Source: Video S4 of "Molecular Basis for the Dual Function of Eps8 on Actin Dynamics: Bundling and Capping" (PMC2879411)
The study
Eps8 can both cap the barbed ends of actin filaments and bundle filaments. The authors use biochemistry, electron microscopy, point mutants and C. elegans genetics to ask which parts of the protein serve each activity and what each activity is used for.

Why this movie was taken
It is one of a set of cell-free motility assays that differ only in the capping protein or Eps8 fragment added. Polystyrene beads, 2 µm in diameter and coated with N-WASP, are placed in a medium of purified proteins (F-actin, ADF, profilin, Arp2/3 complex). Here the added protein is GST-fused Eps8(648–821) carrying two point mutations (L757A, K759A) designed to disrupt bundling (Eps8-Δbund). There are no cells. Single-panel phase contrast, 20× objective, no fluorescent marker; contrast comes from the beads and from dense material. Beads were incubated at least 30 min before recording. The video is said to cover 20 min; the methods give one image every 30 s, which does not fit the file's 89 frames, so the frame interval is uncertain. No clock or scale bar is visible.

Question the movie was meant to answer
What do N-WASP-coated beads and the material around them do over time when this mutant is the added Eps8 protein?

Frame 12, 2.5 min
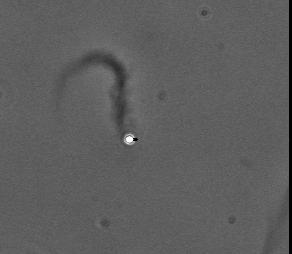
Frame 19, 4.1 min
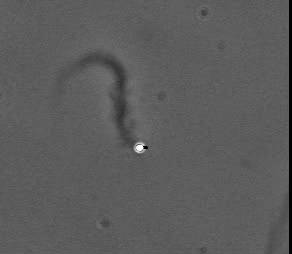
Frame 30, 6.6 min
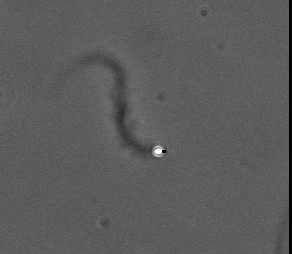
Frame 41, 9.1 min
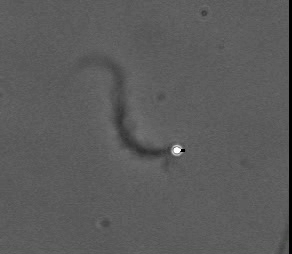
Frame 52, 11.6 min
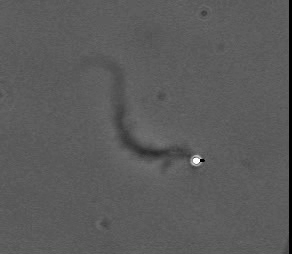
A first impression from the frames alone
Comet gains density for minutes after leaving the bead, at roughly constant width, before it fades. Seen: stretches that are pale just behind the bead become the darkest parts of the comet later (lower middle limb by about 5-7 min, second bend by about 9-12 min), then fade. Established: efficient capping should largely confine assembly to the bead surface. Inference: a subset of barbed ends may stay open or reopen in the tail when Eps8-Δbund caps, or detached Arp2/3 branches may keep growing. The lack of obvious widening suggests infilling of the network rather than outward growth, though compaction is possible. The halo hides only the part closest to the bead, and phase contrast is not a linear measure of actin mass.

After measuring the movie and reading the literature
Actin tail darkens after its bead moves on
In one movie of a bead pushed by actin with an Eps8 mutant, every measured stretch of the actin tail kept getting darker for about four minutes after the bead left and then faded, whereas in the one gelsolin movie the tail only faded; whether actin is added there or existing material packs together or changes its optics is untested.

No test available here measures actin mass: there is no labelled pulse, no z-stack, no dose series and one bead per condition. The substitute, a wide-window halo-corrected integral, was inconclusive, rising in 9 of 15 blocks. What follows is about contrast.

An N-WASP bead nucleates branched actin at its surface and leaves a comet behind. If assembly is confined to the bead, each stretch should be densest when released, then fade. The gelsolin movie does that: 0 of 19 blocks darken between ages 2 and 6 min.

The Eps8-Δbund tail behaves differently. Peak darkness climbs 1.40-fold over the same ages, at 110 of 110 positions (15 of 15 blocks), then drops to 0.83 by 10 min. It happens along the whole path. The bead halo ends by 10 px, the stage is steady, debris and bead rings keep focus, and old stretches fade while young ones darken. The observation is real in this movie.

Repeats are thin. Wild-type Eps8 shows the same sign in 4 of 4 and 5 of 5 blocks within steady-exposure frames, but its bead is close and refocusing, and far from the bead only 3 of 6 segments rise. H1-H2 rises slightly near the bead and falls beyond 16 px. One of three other comet movies therefore agrees, with caveats.

The cause is untested. Growth inside the tail would fit little change of width, no lengthwise compaction and a narrow-window gain in 12 of 15 blocks. Lateral packing would fit the weak wide integral, the ridge's sideways shift and merging strands. Simple defocus fits poorly: blurring old tail to match young peak makes it too wide, 11.7 against 10.0 px. Added protein is possible; Figure S7 shows Δbund on rocket tails in cells.

The capping idea has mixed support. Gelsolin caps far more tightly, but Δbund and wild-type doses are 20-fold or more above their Kcap, so equilibrium open ends should be rare, and the capping fragment H1-H2 does not clearly show the effect.

The paper does not report this. Figure 7 has stills, Figure S4 only protein sizing, Figure S7 vesicle speeds. The nearest paper opened, PMC3281059, shows capping dose reshaping tails and bundles elongating when capper is lowered, with most growth at the surface. What remains new is the rise and fall at fixed tail positions; key closed papers were not readable.

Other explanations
1. Redistribution without new mass: strands closing up, diffuse material drawn to the axis (~30%). For: weak ±16 px integral (9/15 blocks), one-sided shoulder shrinks, ridge moves sideways, separate strands seem to merge. Against: narrowing of 2-9% is too small alone for a 40% peak rise.
2. Axial position or phase optics (~13%). For: no z-stack, thick object. Against: simple defocus was tested: blurring the age-6 tail until its peak matches age 2 needs sigma about 4 px and widens it to 11.7 px, while the real age-2 tail is 10.0 px; debris and bead rings stable. Phase defocus is not simple blur, so not excluded.
3. Other protein binding the ageing tail (~12%). For: Figure S7 shows GFP-Eps8-Δbund on actin rocket tails in cells; ADF binds aged filaments (established). Against: ADF is also in the gelsolin assay; Δbund lacks bundling.
4. Bead halo hiding new tail (<5%): front halo ends by 10 px, rise continues far beyond, gelsolin lacks it. It may account for H1-H2 and part of wild type.
5. Display gain, drift, splicing (<2%): checks.

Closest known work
Nearest: PMC3281059 (opened), N-WASP WCA nanofibres and beads. Same: capping protein dose changes tail architecture; lowering it over an existing tail makes bundles elongate. Differs: CP not Eps8; most new growth at the surface; no delayed densification. Left as new: a rise then fall of contrast at fixed tail positions with Eps8-Δbund.
PMC6417862 (opened): branched networks whose density changes only slightly without ADF/cofilin and thins with it; no rise in passages read.
PMC10152149 (opened): bead comets, decay of tracked defects fitted by exponentials; no rise in passages read.
PMC5608943 (opened): two-colour assembly at nucleation sites with CP.
PMC6586355 (opened): phase-contrast WASp-bead comets, no age profile found.
PMC4506460 (opened): review; gelsolin binds barbed ends more tightly than Eps8.
Closed papers (Pantaloni 2000, Akin & Mullins 2008) not checked.

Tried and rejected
Rejected as main cause: bead halo, drift, display gain, lengthwise compaction, simple defocus blur. Tried without success: a robust total-mass estimate (wide window 8/16 uncorrected, 9/15 corrected). First halo-corrected cohorts for S3 and S7 had too few positions; the later run had 3-5 blocks, and its large S3 and S7 integral ratios near the bead are not trusted because of halo and fill-in. H1-H2 lengthwise correlation too noisy. Wild-type kymograph dominated by exposure jumps, so only constant-background frames were used.

